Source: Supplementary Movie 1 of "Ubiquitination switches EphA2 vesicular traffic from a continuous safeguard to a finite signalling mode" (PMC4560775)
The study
The authors use live imaging of fluorescently tagged EphA2 in cultured Cos-7 cells to ask how its movement between cell membranes relates to its activity, with and without its ligand ephrinA1.

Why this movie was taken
It follows wild-type EphA2 together with Rab5, a marker of early endosomes, in living Cos-7 cells given ligand. Both proteins are ectopically expressed. Pre-clustered ephrinA1-Fc (2 μg/ml) was added immediately after the first frame, so only that frame is before stimulation. Three panels show the same confocal field: left, EphA2-mCitrine in inverted grey scale (darker means more signal); middle, mCherry-Rab5 in inverted grey scale; right, colour overlay with EphA2 in green and Rab5 in magenta, where overlap appears white. One frame every 40 s, 90 frames; the printed clock (min:s) runs from 00:00 to 59:20. No scale bar is shown.

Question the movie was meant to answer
Does the distribution of EphA2 in the cell, and its overlap with Rab5, change after ligand is added, and if so how and when?

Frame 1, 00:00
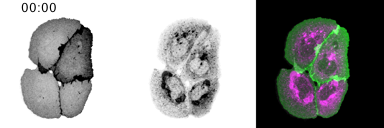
EphA2 is a receptor tyrosine kinase that binds ephrin-A ligands, normally tethered to the surface of neighbouring cells, so it reports cell-cell contact. Ligand binding clusters the receptors, which phosphorylate one another across the cluster. From other work, active receptors are then typically ubiquitinated and endocytosed into early endosomes, where the GTPase Rab5 drives vesicle fusion and cargo is sorted for recycling or degradation. Pre-clustered ephrinA1-Fc mimics the multivalent ligand and, added after this frame, will reach all exposed surface, testing whether EphA2 shifts into Rab5 compartments.

Before stimulation, the four touching Cos-7 cells hold most of their EphA2 at the plasma membrane: EphA2-mCitrine spreads smoothly to the cell edges with only a few puncta, and no nuclei stand out. The upper right cell appears to express the most. EphA2 is densest at cell borders, including finger-like extensions onto neighbours; overlapping membranes probably contribute, and endogenous ephrins may hold receptor there.

Rab5 instead occupies endosomes around the nuclei, scattered puncta in the upper cells and thick, merged-looking perinuclear masses in the lower two, perhaps from Rab5 overexpression. These endosomes show little EphA2, so steady-state receptor there is low, though constitutive cycling through them cannot be excluded.

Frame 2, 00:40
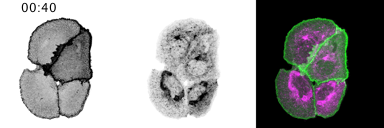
Within the first interval after ephrinA1-Fc addition, the cells start concentrating EphA2 at their free edges while the receptor stays at the plasma membrane. A dense, nearly continuous EphA2 rim now outlines all four cells, most clearly the upper left one, where edge signal rises by about a quarter while receptor just inside the edge falls. Diffuse Rab5 at that margin does not change, so a thicker edge or sharper focus is an unlikely cause, although membrane folding could still contribute. In companion movies of this study, a rim forms equally fast in a ligand-treated cell expressing the Y813F mutant, but not after pervanadate without ligand. Ligand is therefore probably clustering or trapping receptor at the edge.

The cell-cell contacts remodel too: the jagged, EphA2-rich overlap between the upper two cells lengthens and moves along their border, while overlaps at the outer ends shrink. This fits quick, actin-driven protrusion and withdrawal. The Rab5 pattern also changes more in this interval than in later ones, so the disturbance of adding ligand, rather than ligand itself, may be responsible.

EphA2 shows no gain in the Rab5 endosomes, which stay perinuclear. Endocytic delivery is thus not yet detectable, as expected if receptors must first bind, cluster and be internalised.

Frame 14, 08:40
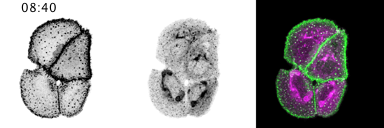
EphA2 is moving from a diffuse pool first into the edge rim, then into discrete clusters and probably endocytic vesicles. The diffuse receptor falls by about a third by 04:40, before distinct puncta appear, while the rims brighten and thicken; early clustering and drift to the edge therefore probably precede visible uptake. Small puncta emerge near the cell margins at about 04:40, spread over all four cells from about 06:00, and become denser and more numerous by 08:40, when the diffuse pool has roughly halved in every cell. This lag fits ligand binding and lateral clustering followed by internalisation, though some puncta may still be surface clusters.

EphA2 is reaching small, peripheral Rab5 endosomes: about 60% of puncta carry a Rab5 spot by 08:40, against about a third expected by chance. Peripheral Rab5 spots themselves increase by roughly half over the same minutes, which suggests that Rab5 is recruited to newly formed endosomes as EphA2 enters, rather than EphA2 only joining existing ones. The large perinuclear Rab5 compartments still gain little EphA2.

Between the upper cells, the overlap loses its jagged fingers, narrows and pales, consistent with protrusion withdrawal and receptor loss.

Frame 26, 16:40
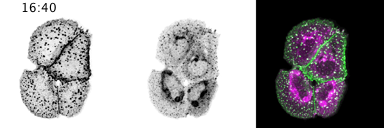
EphA2 is being cleared from the free plasma membrane into what are now more convincingly endosomes. In the upper left cell the rim has been thinning steadily since about 08:00, has lost roughly 40% of its peak by 11:20 and leaves only a faint, broken edge by 16:40; the free edges of both lower cells fall to about half over the same period. Meanwhile puncta enlarge, multiply and occupy positions further inward, some forming an arc around the upper left cell's centre by 14:00. This loss at the edge with gain inside fits continued endocytosis, with early endosomes fusing and probably moving inward along microtubules, and makes surface clusters alone less likely.

About three quarters of the puncta now carry a Rab5 spot, roughly twice the chance level, supporting EphA2 entry into Rab5 endosomes. The large perinuclear Rab5 masses are still not enriched for EphA2, so delivery favours smaller endosomes.

Clearance is uneven: the high-expressing upper right cell loses diffuse EphA2 but keeps a strong outer rim, perhaps because its endocytic capacity is limiting. Its contacts also stay rich in EphA2, where two membranes add up and soluble ligand may penetrate poorly. The cell outlines barely retract.

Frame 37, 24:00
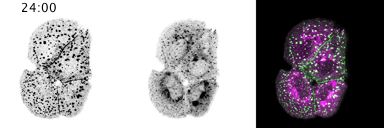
The high-expressing upper right cell is now catching up, clearing EphA2 from its free membrane. Its strong outer rim thins and breaks into puncta, becoming patchy by 22:40 to 24:00, while large puncta fill the cytoplasm around its nucleus. This suggests that its larger receptor load slowed clearance rather than blocked it. The upper left cell has almost no rim left, with especially big puncta beside the nucleus from about 21:00. Endosome fusion and continued cargo delivery probably explain these, though individual fusions cannot be followed.

The contacts also lose EphA2, shrinking from thick bands to thin lines. The upper right cell's contacts reach half their peak at about 22:00, only a few minutes after its free edge, so much of their delay may reflect this cell's slow clearance rather than a special hold on receptor at contacts.

Rab5 compartments reorganise as well: the upper left crescent gives way to scattered puncta, and the thick Rab5 ring around the lower left nucleus loses nearly half of its brightest area between 21:20 and 24:00. Incoming cargo may be redistributing Rab5; a local focus change could contribute, but the lower right mass stays intact. Meanwhile EphA2 is starting to exceed its cell-average level over Rab5-rich perinuclear regions in the two upper cells, and about three quarters of puncta carry Rab5, so endosomal residence continues.

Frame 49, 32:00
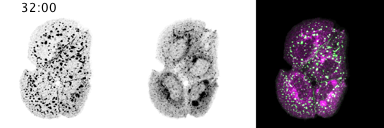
The cells are now clearing EphA2 from its last large surface store, the cell-cell contacts, and gathering internalised receptor into fewer, more central endosomes. The upper cells' contact breaks up first at its inner end, where the membrane-rich patch becomes separate puncta by about 28:00; a thin, broken line remains further out at 32:00. The other contacts also fade, so contact EphA2 is slow to internalise rather than permanently retained.

Puncta leave the upper left cell's margin and collect further in, while some in the upper right cell group into coarse, sometimes elongated clusters. Puncta numbers drift down in most cells, but the average punctum does not grow, so inward microtubule transport with tethering or crowding explains this at least as well as widespread fusion.

Rab5 overlap is near its maximum: about four in five puncta carry a Rab5 spot, against about a third by chance. The upper right clusters that look greener lie on Rab5 spots too, so bright EphA2 outshining Rab5 is a better explanation than loss of Rab5. In the lower left cell the overlap is weaker. The upper left perinuclear Rab5 network is prominent again by 32:00, so its dispersal was temporary or focus-related, whereas the lower left ring stays broken up and is replaced by a one-sided patch of puncta beside the nucleus.

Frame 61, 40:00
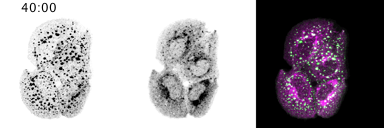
With little EphA2 left at the surface, the cells are now mainly repositioning internalised receptor toward their centres. In the lower right cell, EphA2 already enriched near the Rab5 mass condenses from about 34:40 into a dense band beside the nucleus, and the overlay whitens there. This is not special to that cell: in all four, EphA2 over the Rab5-rich perinuclear regions now stands at about 1.3 to 1.9 times the cell average. Peripheral endosomes probably travel inward along microtubules and fuse or crowd there; at this resolution, close packing could mimic shared membranes. In other cells, growth factor drives EphA2 endosomes centripetally to the nuclear surface, where EphA2 itself helps dock them (PMC8613289), but that route used HGF, not ephrin, and is not tested here.

The lower left cell's puncta thin out at its margin and border the nucleus by 40:00, although a focus change may sharpen that last pattern. In the upper right cell, large, mostly round puncta crowd between the nucleus and its neighbour.

The contacts leave only faint, broken traces. EphA2 signal in the plane has fallen to about half its starting value and is levelling off. It stays constant after pervanadate imaged at the same interval, so bleaching is an unlikely cause; receptor may be degraded, or may leave the focal plane or be undercounted in saturated puncta. About three quarters of puncta still carry Rab5, so a general exit from early endosomes is not apparent.

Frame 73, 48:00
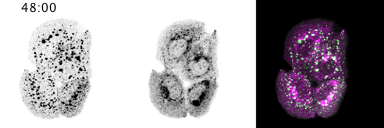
The cells are in a slower, consolidating phase: most internalised EphA2 stays in bright endosomes near the nuclei, with no return to a surface rim. In the upper right cell, puncta gather into large, irregular clusters beside the nucleus while their number falls only slightly. The upper left cell keeps its big juxtanuclear EphA2 bodies throughout. Homotypic fusion or tethering probably explains this, though individual fusions cannot be resolved.

The lower right cell diverges. Its diffuse, fine-grained EphA2 signal climbs gradually through this interval and extends to its margin, and from about 46:00 the dense perinuclear band loosens and broadens, yet its Rab5 mass stays compact. Diffuse Rab5 and the outline of this cell hardly change, so a change in cell shape or a simple focal shift is a poor explanation, though a tilt toward its surface membrane is not excluded. Some receptor may be leaving for small carriers or recycling to the membrane, or newly made EphA2 may be arriving.

Green puncta remain beside whiter ones, but about three quarters still carry a Rab5 spot, with the weakest overlap in the lower left cell. The lower left cell's ring of puncta around its nucleus at 40:00 had dispersed by 41:20, so it was not lasting perinuclear gathering.

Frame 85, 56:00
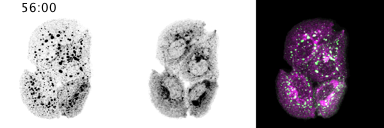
Most internalised EphA2 remains in endosomes near the cell centres almost an hour into stimulation, with no new rim at free edges or contacts. In the upper left cell, a joined, elongated EphA2 body beside the nucleus resolves into separate round bodies by about 49:20. Some large structures are therefore probably tethered or crowded endosomes, so coarse clusters alone are weak evidence for fusion.

In the upper right cell, EphA2 puncta pack more tightly between the two nuclei, while Rab5 condenses into a dense focus beside the nucleus. White patches in the overlay there, and around Rab5 spots near the upper left cell's large EphA2 bodies, together with Rab5 spots on about three quarters of all puncta, argue against wholesale exit from Rab5 compartments, although many puncta stay green.

The lower right cell's fine-grained EphA2 signal keeps rising, which makes a brief focus fluctuation less likely. Its Rab5 mass changes shape slightly but keeps its size and brightness, so EphA2 is being redistributed or added without a matching breakdown of that compartment. Receptor may be entering small carriers or being newly made, but recycling cannot be confirmed.

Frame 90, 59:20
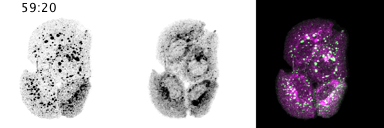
Three of the cells end the hour close to a steady state: EphA2 stays in endosomes, and neither the free-edge nor the contact pool recovers. Small EphA2 puncta still shift between frames, whereas the largest round bodies, such as the two beside the upper right cell's nucleus, barely move, perhaps because they are bulky or tethered.

In that cell, nearby puncta draw into a tighter, partly joined cluster from about 58:00, next to the dense Rab5 focus and partly white in the overlay. Tethering or crowding there is as likely as fusion. The lower right cell is the exception: its raised, fine-grained EphA2 now reaches its margin, without forming a rim, and its origin is still unknown.

Overall, ligand moves EphA2 from the plasma membrane into puncta from about 5 minutes, with contacts clearing a few minutes after the free edges of the cells that share them. Rab5 overlap rises from chance level to about three quarters of puncta or more and stays there. In-plane EphA2 ends at about half its starting value. Without an activity reporter or lysosomal marker, the movie cannot show whether this receptor still signals, or is being degraded or recycled.

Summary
EphA2 is a contact-sensing receptor whose clustering by ligand triggers activation and, from other work, endocytosis into Rab5-positive early endosomes. At 00:00 the four Cos-7 cells hold most EphA2 at the plasma membrane, especially at contacts, while Rab5 marks perinuclear compartments and scattered puncta. Within the first frame after adding ephrinA1-Fc, EphA2 concentrates in a rim at free edges, and the diffuse pool starts to fall. Puncta emerge at about 04:40, spread through all cells from about 06:00 and are dense by 08:40, when the diffuse pool has halved and peripheral Rab5 spots have multiplied. Free edges clear next, to half by about 13 to 14 minutes in three cells and about 20 minutes in the high-expressing upper right cell. Contacts follow within a few minutes, reduced to thin, broken lines by 32:00. Puncta grow at first, then become fewer and more central, probably through inward transport with tethering or fusion. The thick Rab5 ring of the lower left cell breaks up at about 22:00 to 24:00 and does not re-form. In-plane EphA2 falls to about half by 40:00 and then stays level. To 59:20, EphA2 remains largely in bright endosome-like bodies near nuclei, with no new rim; only the lower right cell regains diffuse signal, gradually from about 38:00.

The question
Yes for distribution: after ligand, EphA2 moves from plasma membrane to intracellular puncta, starting at about 5 minutes and largely complete by 32:00 (compare 00:00, 08:40 and 32:00). Yes also for overlap with Rab5, within the limits of resolution: the share of EphA2 puncta carrying a Rab5 spot rises from chance level (about 40%, with about 35% expected) to 60% by 08:40, 73% by 13:20 and about 80% at 29 to 33 minutes, then holds near 75% to 59:20. Greener puncta late on mostly reflect bright EphA2 rather than loss of Rab5, although the lower left cell's overlap is weaker. Crowding and Rab5 overexpression may inflate overlap. With four cells, one pre-ligand frame and no unstimulated control, ligand dependence is strongly suggested rather than proven; in the companion movie, cells given pervanadate without ligand form no early rim, keep most EphA2 at the membrane and do not lose total signal.

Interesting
First, contacts lose EphA2 later than free edges, but only by a few minutes: contacts of the upper right cell reach half at about 22 minutes against about 20 for its own edge, and the lower cells' contact at about 19 against 13 to 14. Three of the four contacts involve the slow, high-expressing cell, so its receptor load explains much of the delay; anchoring by endogenous ephrins or poor ligand access may explain the rest. Labelled ephrinA1-Fc, ephrin-depleted neighbours and cells matched for expression would separate these.

Second, diffuse, fine-grained EphA2 rises in the lower right cell from about 38:00 to 59:20 while its neighbours stay punctate. Recycling or new synthesis could explain it; a shape or focal change is less likely because diffuse Rab5 in that cell stays constant. The rise is clear, but it occurs in one cell. Surface labelling, photoconverted EphA2, cycloheximide and z-stacks would distinguish them.

Third, large perinuclear Rab5 masses are EphA2-poor early, yet from roughly 20 to 25 minutes EphA2 gathers at Rab5-rich central regions, and by 40:00 it exceeds the cell average there in all four cells. Peripheral endosomes may feed a later central compartment, though crowding could mimic this; the gathering is fairly certain, the sharing of membranes is not. Endogenously tagged Rab5, super-resolution imaging and microtubule depolymerisation would test it, with Rab7, Rab11 and a lysosomal marker showing where the missing half of the signal goes.

